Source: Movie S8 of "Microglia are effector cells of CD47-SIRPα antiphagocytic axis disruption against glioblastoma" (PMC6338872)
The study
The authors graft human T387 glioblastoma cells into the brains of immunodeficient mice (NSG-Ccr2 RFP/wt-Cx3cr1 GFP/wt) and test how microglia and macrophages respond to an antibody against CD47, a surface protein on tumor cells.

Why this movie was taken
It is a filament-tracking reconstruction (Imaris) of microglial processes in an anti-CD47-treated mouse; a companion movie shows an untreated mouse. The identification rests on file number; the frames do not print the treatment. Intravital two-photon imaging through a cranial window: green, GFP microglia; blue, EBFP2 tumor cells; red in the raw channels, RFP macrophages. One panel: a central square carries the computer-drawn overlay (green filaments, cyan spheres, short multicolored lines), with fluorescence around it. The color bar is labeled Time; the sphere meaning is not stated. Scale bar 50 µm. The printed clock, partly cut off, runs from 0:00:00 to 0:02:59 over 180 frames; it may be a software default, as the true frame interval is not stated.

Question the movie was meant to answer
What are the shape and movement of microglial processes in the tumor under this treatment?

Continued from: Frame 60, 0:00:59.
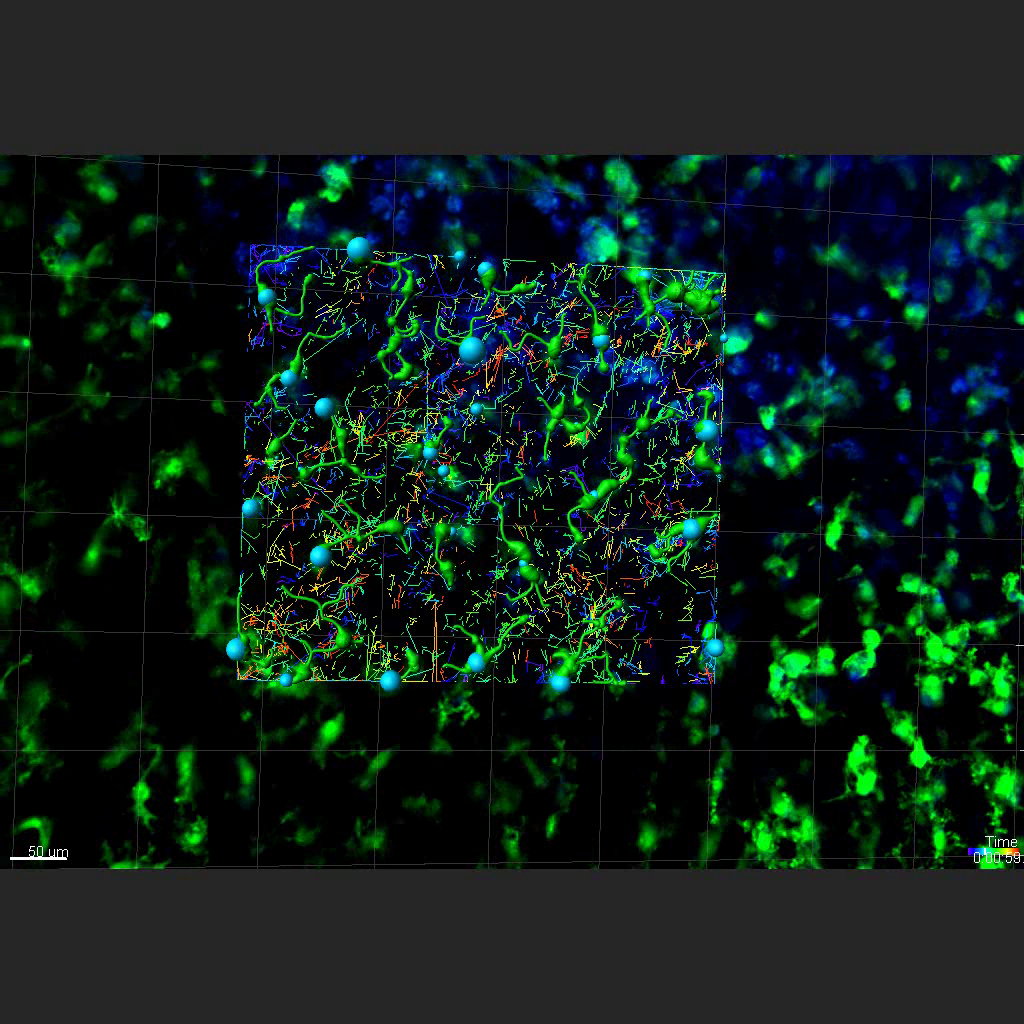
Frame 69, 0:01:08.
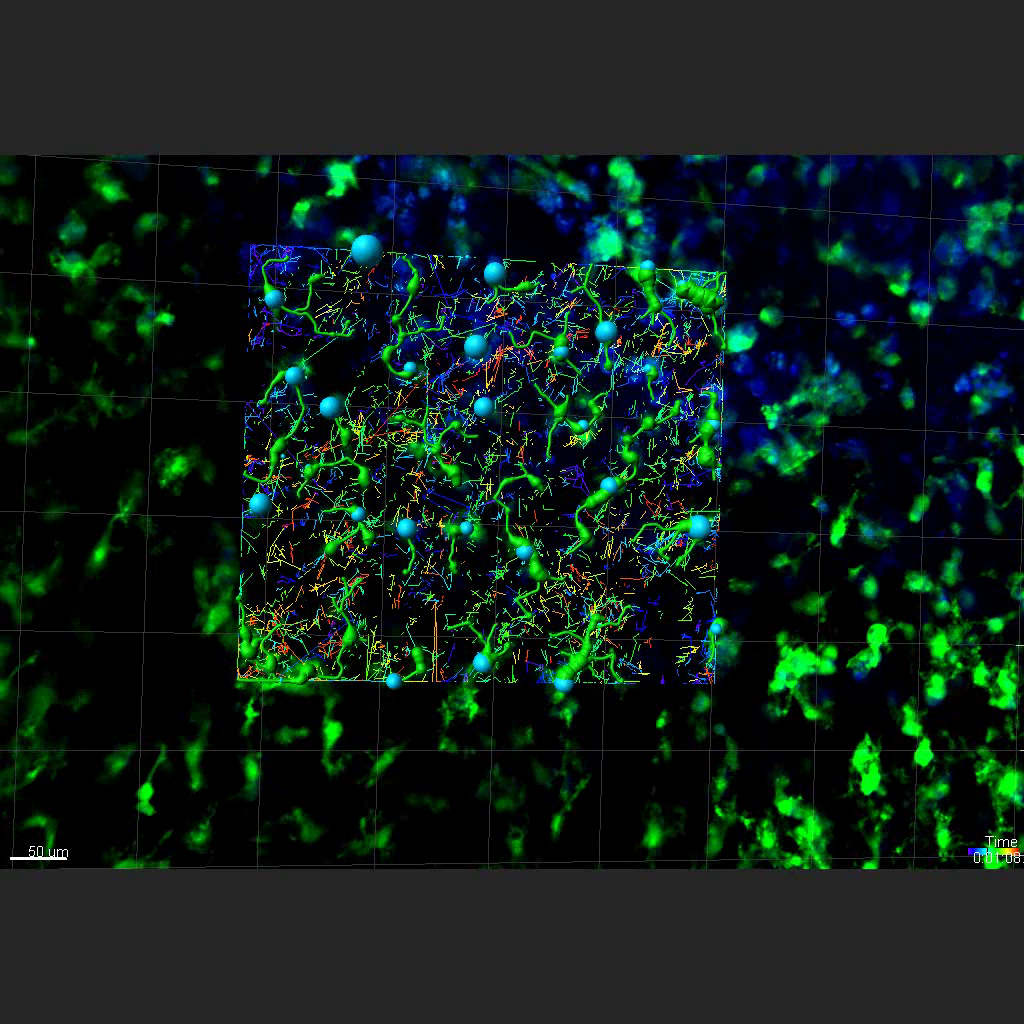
The microglial cell that seemed to wrap tumor material does not complete a phagocytic cup. Its rounded body and curved arm stay beside the EBFP2-positive patch, but the arm now looks more like a tapered hook than a pouch, and the patch remains visible at its edge. The cell may be probing the target and pulling back, but overlap in depth fits equally well, so the last note's best candidate for uptake is now weaker.

Focus is the likelier cause of most other changes, since they occur together across distant cells, along with a shared shift of about 5 µm. The large cluster fills in its hollow center, and the tall pointed cell resolves into two rounded parts. Far away on the tumor-poor side, the star-shaped cell becomes a thin spindle and the crescent dims.

Microglial bodies otherwise keep their spacing along the tumor border, so there is no resolved migration. Traced links again switch without matching growth.

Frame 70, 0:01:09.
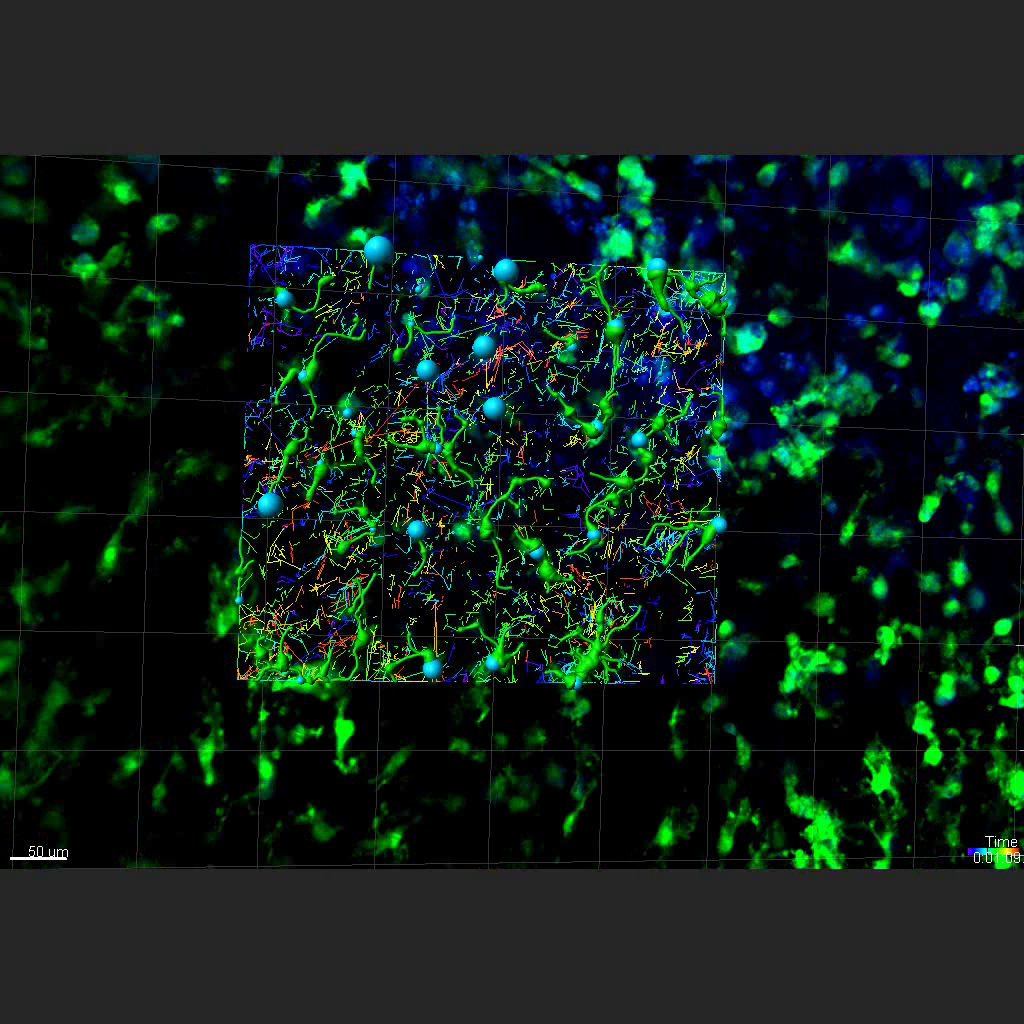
The brain has probably shifted under the window again and the imaged plane has changed depth, so most of this abrupt change is not microglial behavior. In a single clock step, GFP microglia across the field move about 10 µm the same way, along with neighboring EBFP2 tumor cells. Unless corrected, such shifts would inflate any motility measured from the tracks.

More rounded GFP bodies appear in the tumor-rich tissue, some overlapping EBFP2. Recruitment would not fill so many sites at once, so they were probably already there at another depth. The sparse microglia I described in the tumor at the start therefore partly reflected depth.

The cell that may have probed tumor material loses its curved arm, and the EBFP2 patch fades with it. Because both go together during the shift, this shows neither digestion nor retraction. The large cluster opens dark gaps again, while the spiky cell below it persists, now more ragged. No engulfment is resolved.

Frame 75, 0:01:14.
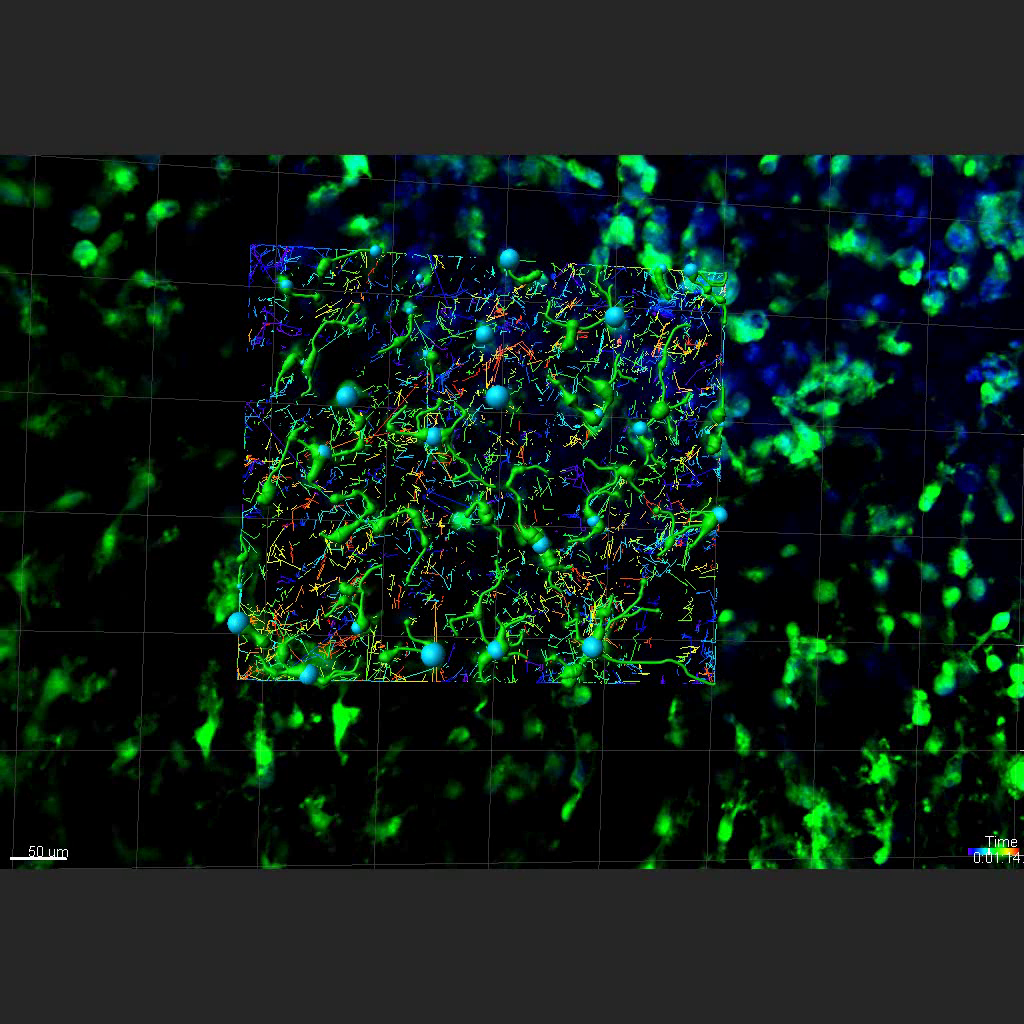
Microglia among the tumor cells show a more open arrangement, but this is probably a new view of existing cells more than new movement. Beside the traced region, deeper in the tumor-rich tissue and roughly 200 µm from the large cluster followed so far, a second cluster comes up more brightly. Over successive frames its dark gaps merge into one elongated hollow, with GFP strands crossing it and a short, spiky tip at its outer end. The outline then holds, so it is not single-frame noise. Microglia could open such a space by pulling their edges back through actomyosin contraction, but the gaps were already there, fainter, before, and a depth change explains that more simply. The hollow holds no clear EBFP2, so it is not evidence of a phagocytic cup. The first cluster meanwhile thins to a multi-armed outline.

Near the spiky cells, a teardrop-shaped microglial cell with a thin tail comes into view, while on the opposite, tumor-poor side a long spindle breaks into separate pieces. Such distant, simultaneous changes again favor focus. A shared shift of about 10 µm gives no sign of migration, and no uptake is resolved.

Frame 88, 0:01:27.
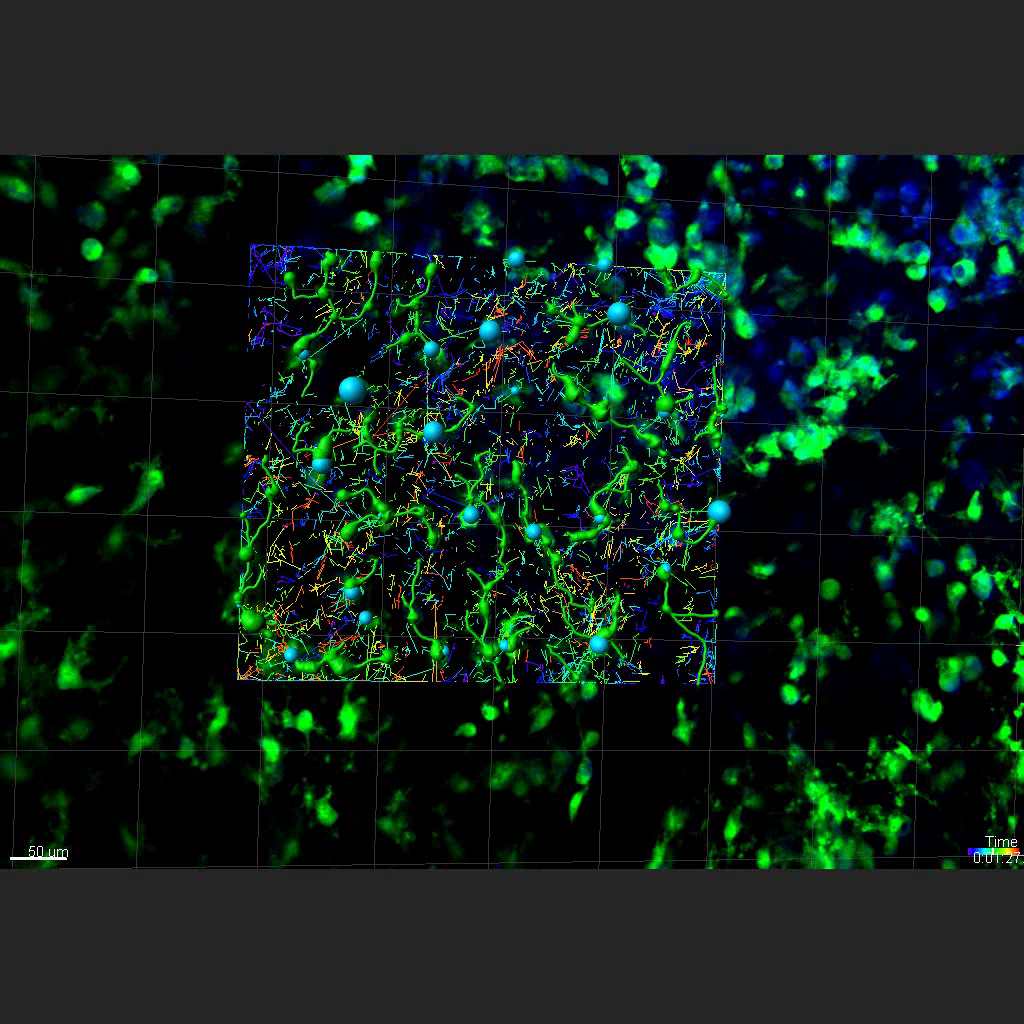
Microglia beside the tumor keep their territories, while a finely branched cell appears between the second cluster, among the tumor cells, and the spiky cells. It emerges progressively from a faint patch into a speckled, bushy arbor roughly 40 to 50 µm across, without its center moving. Actin-driven branching could add such fine processes, but a slow change in depth is likelier: the first large cluster, by now a multi-armed outline below the new arbor, dims and loses arms over the same interval, and the tailed teardrop cell is lost. A rounder cell between them barely changes, as expected if thick bodies stay visible through more depth than thin processes.

The spiky cells show more fine, beaded branches, again suggesting that some microglia near the tumor keep elaborate arbors. The second cluster's hollow largely fills in, so that opening was no lasting retraction. Distant tumor-poor microglia also sharpen or vanish, supporting a focus effect. GFP and EBFP2 still overlap in places, but no uptake or collective migration is resolved.

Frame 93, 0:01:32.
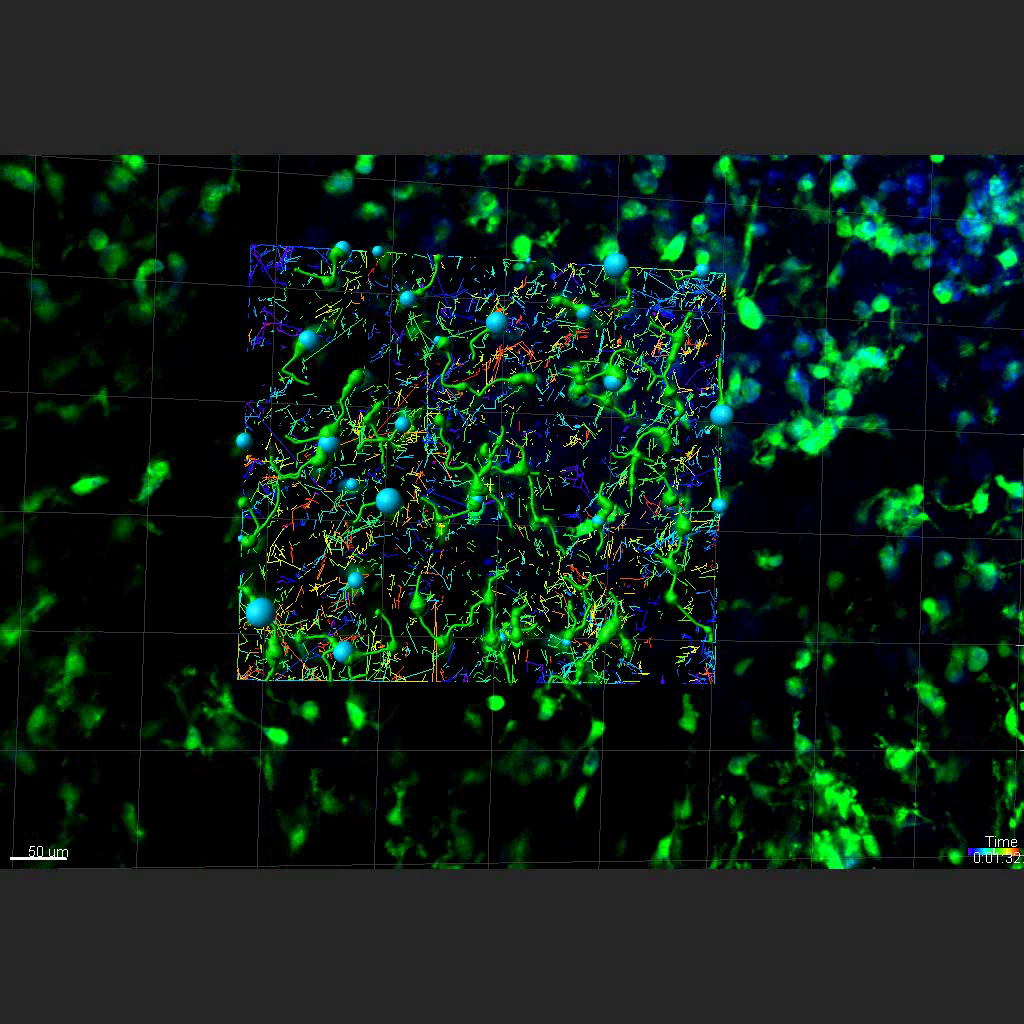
Microglia at the tumor border show longer, clearer processes while their bodies stay in place. Next to the traced region, a body already partly visible brightens into a teardrop, and a straight process lining up with it sharpens over successive frames to roughly 70 µm. Because the process comes up along much of its length, with no tip advancing, the imaged plane has probably moved into it.

The better candidate for growth is the small cell beside the bushy one, which gains a forked arm of about 20 µm toward that neighbor. Actin assembly could extend it, but the bushy cell's strands and fine processes on the second cluster sharpen too, so focus remains likelier. The first cluster is now almost gone from view without any of its cells being seen to leave.

On the distant tumor-poor side, a curved cell and a spidery arbor appear while others fade, as depth change predicts. Microglia with elaborate arbors therefore occur on both sides. GFP–EBFP2 contacts near the second cluster persist without resolved uptake.

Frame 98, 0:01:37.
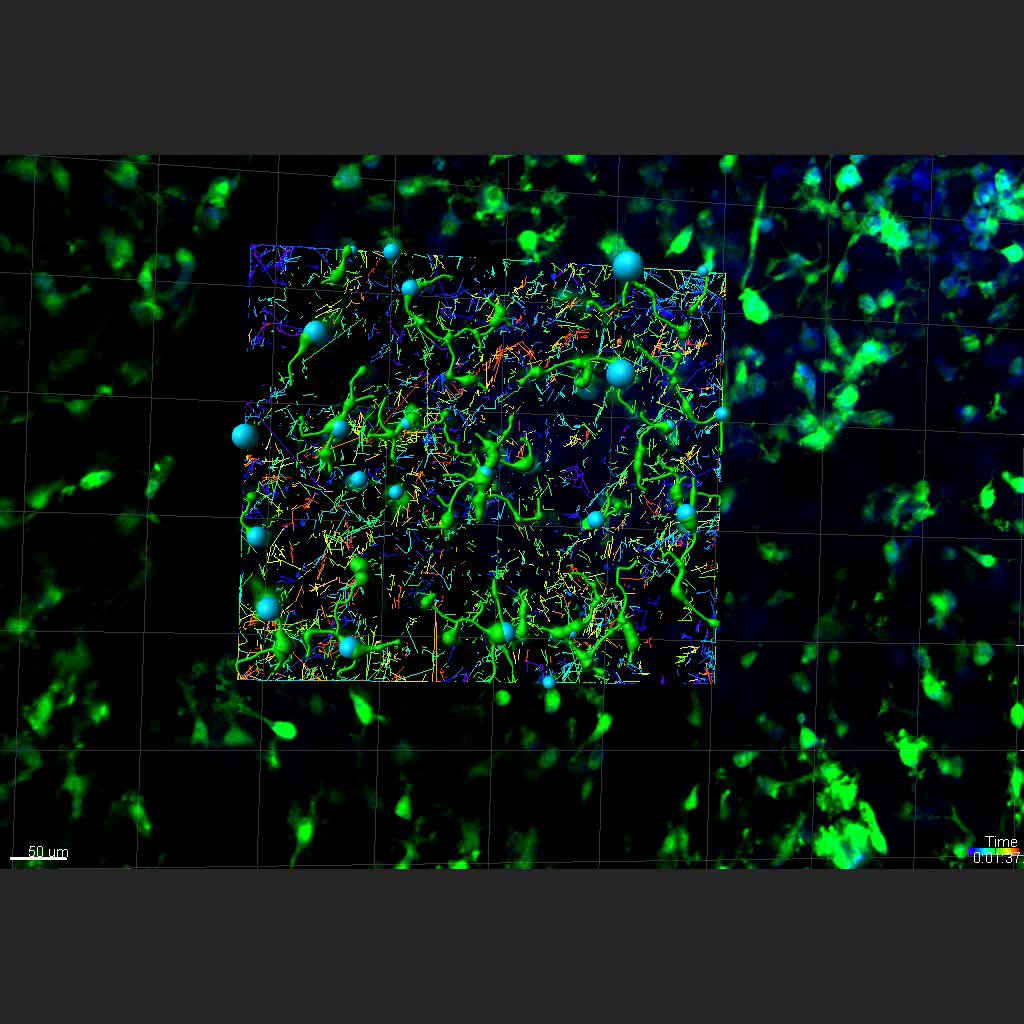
Microglia inside the tumor-rich tissue now show fine processes, so those near tumor cells are not all rounded and amoeboid. Next to the long straight process, which persists with its teardrop body, faint rounded GFP cells gradually resolve into a star-shaped cell with thin, radiating branches among EBFP2 tumor cells. Actin-driven sprouting could produce this, but several branches sharpen together around bodies already partly visible, so a slow depth change is likelier.

The second cluster smooths and narrows while keeping a side arm, and beside it a pointed profile with both GFP and EBFP2 signal becomes distinct. It could be a microglial cell carrying tumor material or pressed against a tumor cell; overlap in depth fits too, and no engulfment is seen. The bushy cell becomes denser and less branched, and the forked arm toward it is no longer distinct, weakening my growth candidate. Bodies across the field share a shift of about 7 µm, so the microglia show no resolved migration.

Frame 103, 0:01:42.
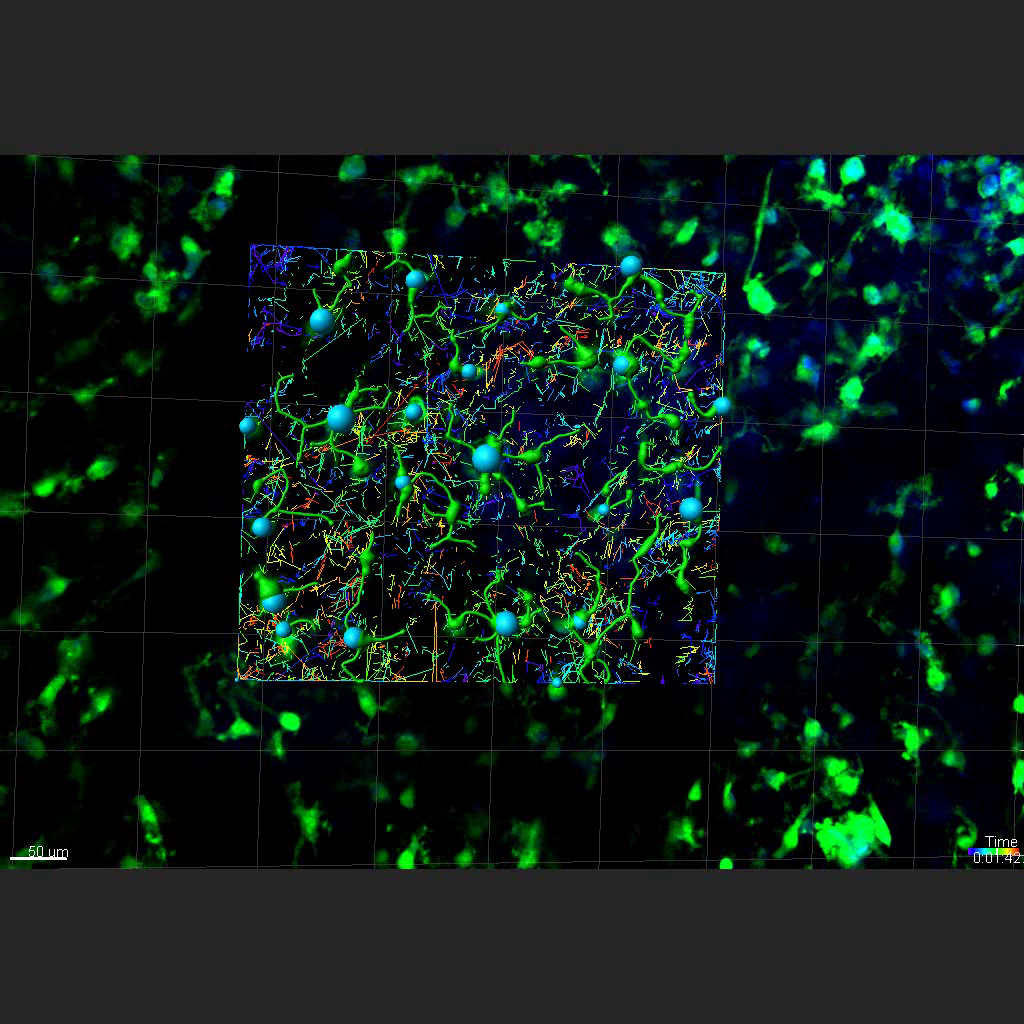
Microglia near the tumor appear to separate, but overlapping cells leaving the focal plane explain this better than coordinated retraction. The second cluster, now a broad chain of GFP bodies among the tumor cells, thins over successive frames until compact bodies stand apart, with dark gaps between them. Retracting processes could do this, but the chain may never have been continuous. Farther from the tracing, thin, curling branches sharpen around a faint cell while the teardrop cells on the tumor-poor side dim, as a slow depth change predicts.

The teardrop cell beside the tracing keeps its long, straight process, about 90 µm with its faint tip, while its body becomes broader and blunter. The process now lines up continuously with the body, supporting the idea that they are one cell. It stays straight and in line through the interval, unlike a tip that probes and withdraws, though how long it lasts in real time is unknown.

EBFP2 signal beside the chain gains some overlapping GFP, possibly contact, but no engulfment is resolved. Bodies shift together by nearly 10 µm, so again there is no evidence of migration.

